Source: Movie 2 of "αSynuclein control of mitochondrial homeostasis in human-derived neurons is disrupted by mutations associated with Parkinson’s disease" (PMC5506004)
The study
The authors grow human neurons from pluripotent stem cells, make them overexpress α-synuclein (wild-type, or the Parkinson's disease variants A30P or A53T), and examine the transport and shape of mitochondria in their axons.

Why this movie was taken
It is the wild-type α-synuclein example in a set of four; the others show control neurons transfected with mCherry, and neurons with A30P or A53T. The neurons were co-transfected with wild-type α-synuclein and mito-GFP, a GFP carrying a mitochondrial-targeting sequence, so the signal marks mitochondria; α-synuclein itself is not shown. Single panel, displayed in inverted grey: mitochondria are dark on a pale background. Live imaging, one frame every 3 s for 150 s; the printed clock runs from 00:00 to 02:30 (min:s). Scale bar (black, top right) 10 µm. The frames do not label which end of the axon leads to the cell body. Movies like this were turned into kymographs to track movement.

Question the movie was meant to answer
How do axonal mitochondria behave in a neuron overexpressing wild-type α-synuclein: which move, in which direction, how far and how fast, and which stay in place?

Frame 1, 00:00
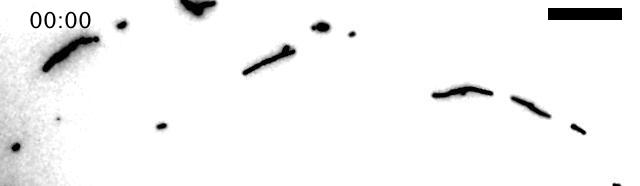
Mitochondria in a human neuron's axon supply ATP and buffer calcium far from the cell body. In axons generally, kinesin-1, coupled through Miro and TRAK adaptors, carries them outward along microtubules, while dynein returns them; anchors such as syntaphilin hold many in place, and fission and fusion set their length. α-Synuclein, a presynaptic protein that binds membranes, is overexpressed here in its wild-type form. The movie probes whether mitochondria still travel under that load, and how far and how fast, but without the control it cannot by itself show an α-synuclein effect.

At the start, the axonal mitochondria are a mixed, sparsely spaced population. Several are elongated, roughly 6–9 µm long, and lie end to end with gaps between them, probably following one or more axons whose membrane is unlabelled. Others are short rods or dots of about 1–2 µm. The longest-looking one ends in a small bead, which could be a constriction or a separate mitochondrion touching its tip; a side bump on another could likewise be a branch or an overlap. The diffuse haze near the first may be out-of-focus signal from a cell body, but that is a guess, so outward and inward remain unassigned. A single frame cannot tell moving mitochondria from docked ones.

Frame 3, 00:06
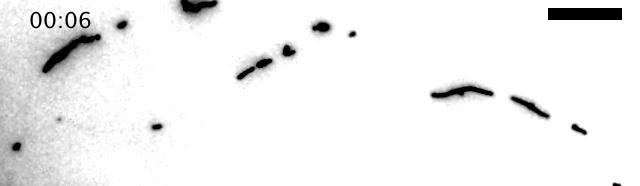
Mitochondria on this stretch of axon are now separating: some are pulled along while their neighbours stay put. The elongated one with the side bump parts in two steps. By 00:03 a gap opens beside the bump, and by 00:06 the long portion has moved toward the hazy side and shows a second break. Its rear end retreats about 1.2–1.4 µm in the last 3 s while its front advances only about 0.5 µm, so the train shortens and its rear piece looks thicker. The bump and adjoining tip hardly move.

Motor pulling, perhaps against an anchored end, could do this. Drp1-driven fission is possible, but so is the sliding apart of touching or overlapping mitochondria; mito-GFP cannot show whether their membranes were continuous.

A short mitochondrion elsewhere creeps the same way, roughly 0.1 µm/s. Most others stay in place, consistent with docking or pausing, and the long one keeps its terminal bead. Some transport therefore persists with wild-type α-synuclein, though its outward or inward direction is unknown.

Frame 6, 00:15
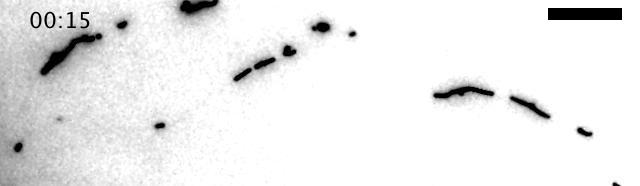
Two of the mitochondria that parted earlier touch again and then separate, which looks more like opposing pulls than steady transport. By 00:09 they form one unbroken outline. By 00:15 the gap is back: the leading piece has moved about 0.7 µm toward the hazy side in 3 s, while the trailing piece holds the ground it regained, about 0.35 µm the other way since 00:06. Such quick rejoining and parting favours separate mitochondria bumping together over completed fission, though a thin unseen tether remains possible. Competing kinesin and dynein, or motors pulling against an anchor, could drive it.

The long mitochondrion near the haze changes shape while staying put. Its middle narrows, a bulge sharpens toward the hazy end, and a slight gap appears before its terminal bead. An overlapping neighbour may be sliding along it, or its contents may be redistributing.

The short rod farthest from the haze creeps about 0.75 µm away from it (0.08 µm/s), far below typical fast axonal transport. Most others remain docked or paused.

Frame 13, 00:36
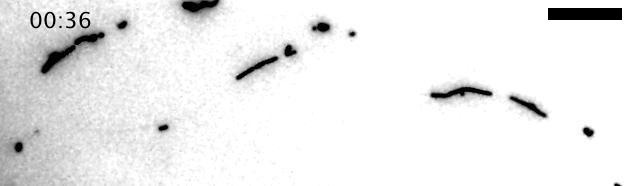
The long mitochondrion near the haze parts at the narrowed neck noted earlier. It is joined at 00:24, but from 00:27 a gap of about 0.8 µm separates two shortened pieces. The hazy-side piece then extends its tip back about 0.75 µm in 6 s, so the pieces almost touch by 00:36 while the other hardly moves. Tension drawing out a neck that briefly breaks would fit, as would two touching mitochondria sliding apart; completed fission remains unproven. The middle pair also shuttles: its gap widens to about 1.5 µm by 00:27, then the hazy-side member snaps back about 1 µm in 3 s and the two nearly touch at 00:30, so back-and-forth pulling is not unique to one site.

A tiny, dim particle moves faster. It goes about 1.5 µm away from the haze, reverses by 00:21, then travels roughly 5 µm toward the haze at about 0.3 µm/s and stops from 00:33. If it is one mitochondrion, motor-driven travel persists here, probably after a switch in the dominant motor.

The short rod farthest from the haze folds into a U at 00:24 and is compact by 00:27–00:30, with little advance. Most larger mitochondria shift by half a micrometre or less, consistent with anchoring.

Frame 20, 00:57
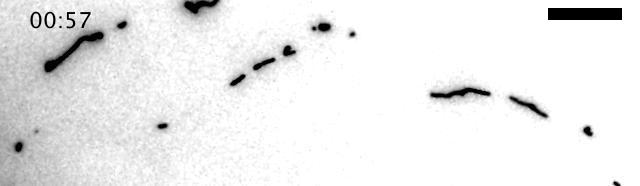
The axonal mitochondria are being moved back and forth more than carried onward. The middle pair, in contact at 00:36, parts again by 00:42. Its hazy-side member moves about 1.3 µm in the 6 s to 00:45 and the gap reaches roughly 1.5 µm by 00:48. That member springs back about 1 µm by 00:51, then withdraws again by 00:57, while its partner shifts less than half a micrometre. Repeated parting at one place further favours two separate mitochondria; the quick returns fit either opposing motors or recoil of an unseen tether.

Farther from the haze, a whole elongated mitochondrion slides about 0.8 µm toward it by 00:42 and drifts back by 00:54. Its neighbour stays put, so this is local force, not stage drift.

The mitochondrion nearest the haze becomes one continuous outline with a thick end and thin neck, nearly parting once at 00:51, and its tip draws back about 0.6 µm. Rejoining weakens the case for lasting fission, but mito-GFP outlines cannot prove fusion. No long run appears, the dim particle stays parked near the haze, and most others remain docked or paused.

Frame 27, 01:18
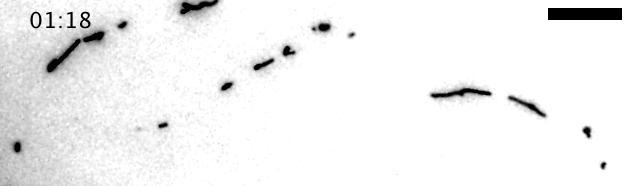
Transport on this stretch now includes real runs, in both directions. The dim, small particle that had parked near the haze moves about 3 µm away from it between 00:57 and 01:03, pauses until 01:06 almost exactly where it sat at the start, then dashes roughly 11 µm farther by 01:18 at about 0.8–1 µm/s. That speed fits motor-driven axonal transport, and the repeated stop may mark a local docking site, provided this faint signal is one mitochondrion throughout. At the other end, a mitochondrion lingering at the field edge sets off after 01:12 and travels about 3 µm toward the haze, at roughly 0.5 µm/s. Wild-type α-synuclein therefore has not abolished travel either way.

The hazy-side member of the middle pair creeps steadily away from its stationary partner (about 1.6 µm, or 0.08 µm/s), looking shorter, though fading of the signal exaggerates this. The gap widens to about 3.5 µm without recoil, strengthening the view that these are now separate mitochondria and weakening the tether idea.

The long mitochondrion near the haze thins and parts again at its neck by 01:15–01:18, so that junction is unstable. The long pair far from the haze remains docked or paused.

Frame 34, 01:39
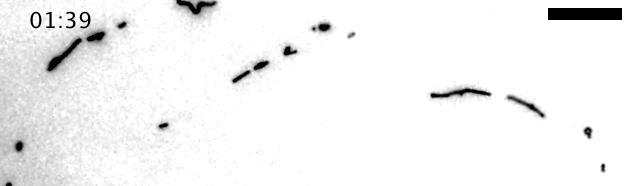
The hazy-side member of the middle pair reverses. It creeps away from its partner until 01:30, when the gap peaks at about 4 µm. By 01:33 its partner-facing end stretches forward while its rear stays put, and by 01:36 the rear has followed. Its centre shifts about 2.7 µm in 6 s, then nearly stops, leaving a gap of roughly 0.6 µm. Stretching from the front suggests motors pulling the leading end against a held rear that then lets go, probably after a switch in the dominant motor. Recoil of an unseen tether remains possible. The partner keeps its near end in place while its far end draws in about 0.7 µm.

The dim particle apparently passes a docked rod and reappears beyond it by 01:24, still near 0.8 µm/s, before being lost. The mitochondrion that ran toward the haze earlier has stalled. The junction near the haze stays open at about 0.8 µm, longer than its earlier partings, which favours two separate mitochondria.

The long mitochondrion at the field edge buckles into a sharp V, suggesting compression along its length, although part of it lies beyond the field. The compact one far from the haze now shows a pale centre and a short tail as its overexposed signal fades, so this reveals a shape probably made when it curled. A ring is likely, but an indented spheroid can look the same by fluorescence (PMC5762872). Most others stay docked or paused.

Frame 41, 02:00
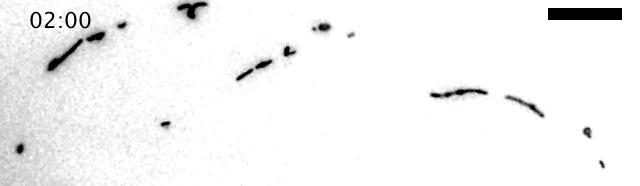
Axonal mitochondria spend this interval mostly deforming and creeping, with no sustained run visible. The middle pair moves as a unit: both members step about 0.5 µm away from the haze at 01:48, slip partly back by 01:51, and end roughly 0.4 µm farther from it than at 01:39. The gap stays near 0.5 µm and the neighbouring mitochondria do not join the step, so the two probably share a local pull or a link rather than riding on drift of the whole axon.

The V-shaped mitochondrion at the field edge folds further. Its span falls from roughly 5 to 4 µm, and by 01:54 its limbs meet in a T-like hairpin. Continued compression is likely, perhaps from motors driving its ends together, and the bend shows how flexible the organelle is.

The long mitochondrion far from the haze extends about 0.5 µm toward it, then retracts by 01:54 and becomes beaded. Uneven matrix content or local constrictions could cause this; it has not visibly divided. The farthest small rod tilts and moves about 0.4 µm after 01:54. The pieces near the haze remain apart, and most others remain docked or paused.

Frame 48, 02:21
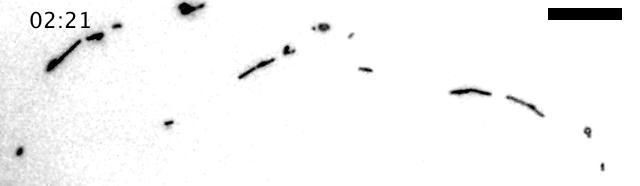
A small piece of mitochondrion leaves a larger one and is carried off, the clearest run so far and the best candidate for fission. The beaded mitochondrion far from the haze still has a faint, narrow bridge behind its hazy-side bead at 02:03. By 02:06 a gap of about 1.6 µm has opened, and the 1.8 µm piece has run roughly 10 µm toward the haze by 02:21. It starts at 0.3–0.4 µm/s, speeds up to about 0.7–0.8 µm/s from 02:09, and never reverses. The remaining 5.5 µm eases about 0.6 µm the other way over some 9 s, as if released from tension, then stays put. Drp1-driven scission, perhaps helped by motor pulling, is likely; separation of two abutting mitochondria remains possible. The contrast suggests the small piece had active motors while the larger part stayed anchored.

The middle pair regains contact by about 02:12. The hairpin mitochondrion collapses into a compact, tailed body, probably by further folding. A small mitochondrion near the haze hops about 0.6 µm by 02:21; most others remain docked or paused.

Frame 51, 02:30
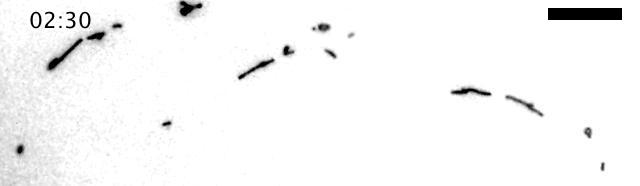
The small mitochondrion that left the larger one keeps travelling toward the haze, then slows. It covers about 2.2 µm in each of the first two 3 s steps (0.7–0.75 µm/s), but only about 1 µm in the last, reaching roughly 15 µm of one-way travel since 02:03. Its long axis tilts as its path curves, as expected if it follows a bent microtubule track. The slowing, with its nearest neighbours still 3–4 µm away, could be a local obstacle, fewer engaged motors or the start of a pause. Its parent stays put and the two do not rejoin, strengthening separation without proving scission.

The middle pair remains in contact. A small mitochondrion near the haze jumps back about 0.6 µm and out again, going nowhere overall, and most others shift by about 0.3 µm or less, consistent with docking or pausing.

Overall, this neuron retains motor-driven runs in both directions, but in only a few small mitochondria; larger ones mostly stay, stretch or fold. Whether wild-type α-synuclein causes that balance requires the control.

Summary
Mitochondria supply ATP and buffer calcium along the axon; in axons generally, kinesin and dynein move them along microtubules while anchors hold many in place. In this neuron overexpressing wild-type α-synuclein, most larger mitochondria stayed docked or paused, yet were pulled, bent and reshaped. The elongated mitochondrion with the side bump separated from 00:03. Two of its parts then met and parted repeatedly: the gap reached about 1.5 µm at 00:27 and 00:48 and about 4 µm at 01:30, one member reversed quickly at 01:30–01:36, both stepped together at 01:48, and they were touching again from about 02:12. This suggests alternating pulls, from opposing motors or an elastic link. The long mitochondrion near the haze parted at 00:27, rejoined, then parted again by 01:18 and stayed parted. Sustained runs were few and involved small mitochondria. A dim particle shuttled near the haze, then apparently ran away from it after 01:06; another mitochondrion moved toward the haze from 01:12. After 02:03 a 1.8 µm piece left a larger mitochondrion and travelled about 15 µm toward the haze by 02:30, while its parent stayed. Elsewhere, a mitochondrion at the field edge folded into a hairpin and collapsed, probably under compression.

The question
The movie answers this partly. Most mitochondria remain within about 1 µm of where they began (compare 00:00 and 02:30). The clearest mover covers about 15 µm toward the haze, starting at 0.3–0.4 µm/s and then mostly at 0.5–0.8 µm/s (02:03–02:30). Another covers about 3 µm the same way at roughly 0.5 µm/s, then stalls (visible at 01:18). A faint particle travels about 5 µm toward the haze (00:18–00:33), then about 3 µm and 11 µm the opposite way, the last at 0.8–1 µm/s (01:06–01:18), but its identity is less certain. The middle pair mainly shuttles. Outward and inward cannot be assigned because the cell body is not identified. The matching control movie also shows mostly stationary mitochondria with one clear run of about 7 µm, so these two examples alone cannot show whether α-synuclein alters transport; that needs many axons per condition.

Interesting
1. A small mitochondrion separates from an anchored parent and immediately runs (02:03–02:30). Scission may release mobile cargo from docked mitochondria; in fly axons, stationary and moving mitochondria do interconnect through fusion and fission (PMC4705540). Separation is near certain; fission is likely but unproven. Test with labelled Drp1, an outer-membrane marker and matrix photoactivation, with Drp1 inhibited.

2. The middle pair repeatedly parts and rejoins, with fast returns (00:27–00:30, 00:48–00:51, 01:30–01:36). Opposing motors or an elastic tether could explain this. In reconstituted transport, TRAK adaptors keep kinesin-1 and dynein from pulling against each other (PMC10011603), so switching between motors may be likelier than a direct tug-of-war. The movement is clear; its cause is uncertain. Test by imaging microtubules, ER and outer membranes together, cutting any link by laser, and inhibiting dynein or kinesin-1. Matrix photoactivation would show whether contact is fusion.

3. The short rod farthest from the haze folds into a U at 00:24, is compact by 00:30, and shows a pale centre with a tail from about 01:24 to 02:30, once fading of its overexposed signal lets the centre be seen. Ring-shaped mitochondria accompany oxidative or depolarising stress in other cells, but uncoupled mitochondria that look like rings can be indented spheroids (PMC5762872). The U-fold favours self-curling here; illumination damage is also possible. I am fairly sure of the fold, less of a true ring, and not of its meaning. Test with super-resolution, membrane-potential and ROS sensors, lower light, and ring counts in control neurons.

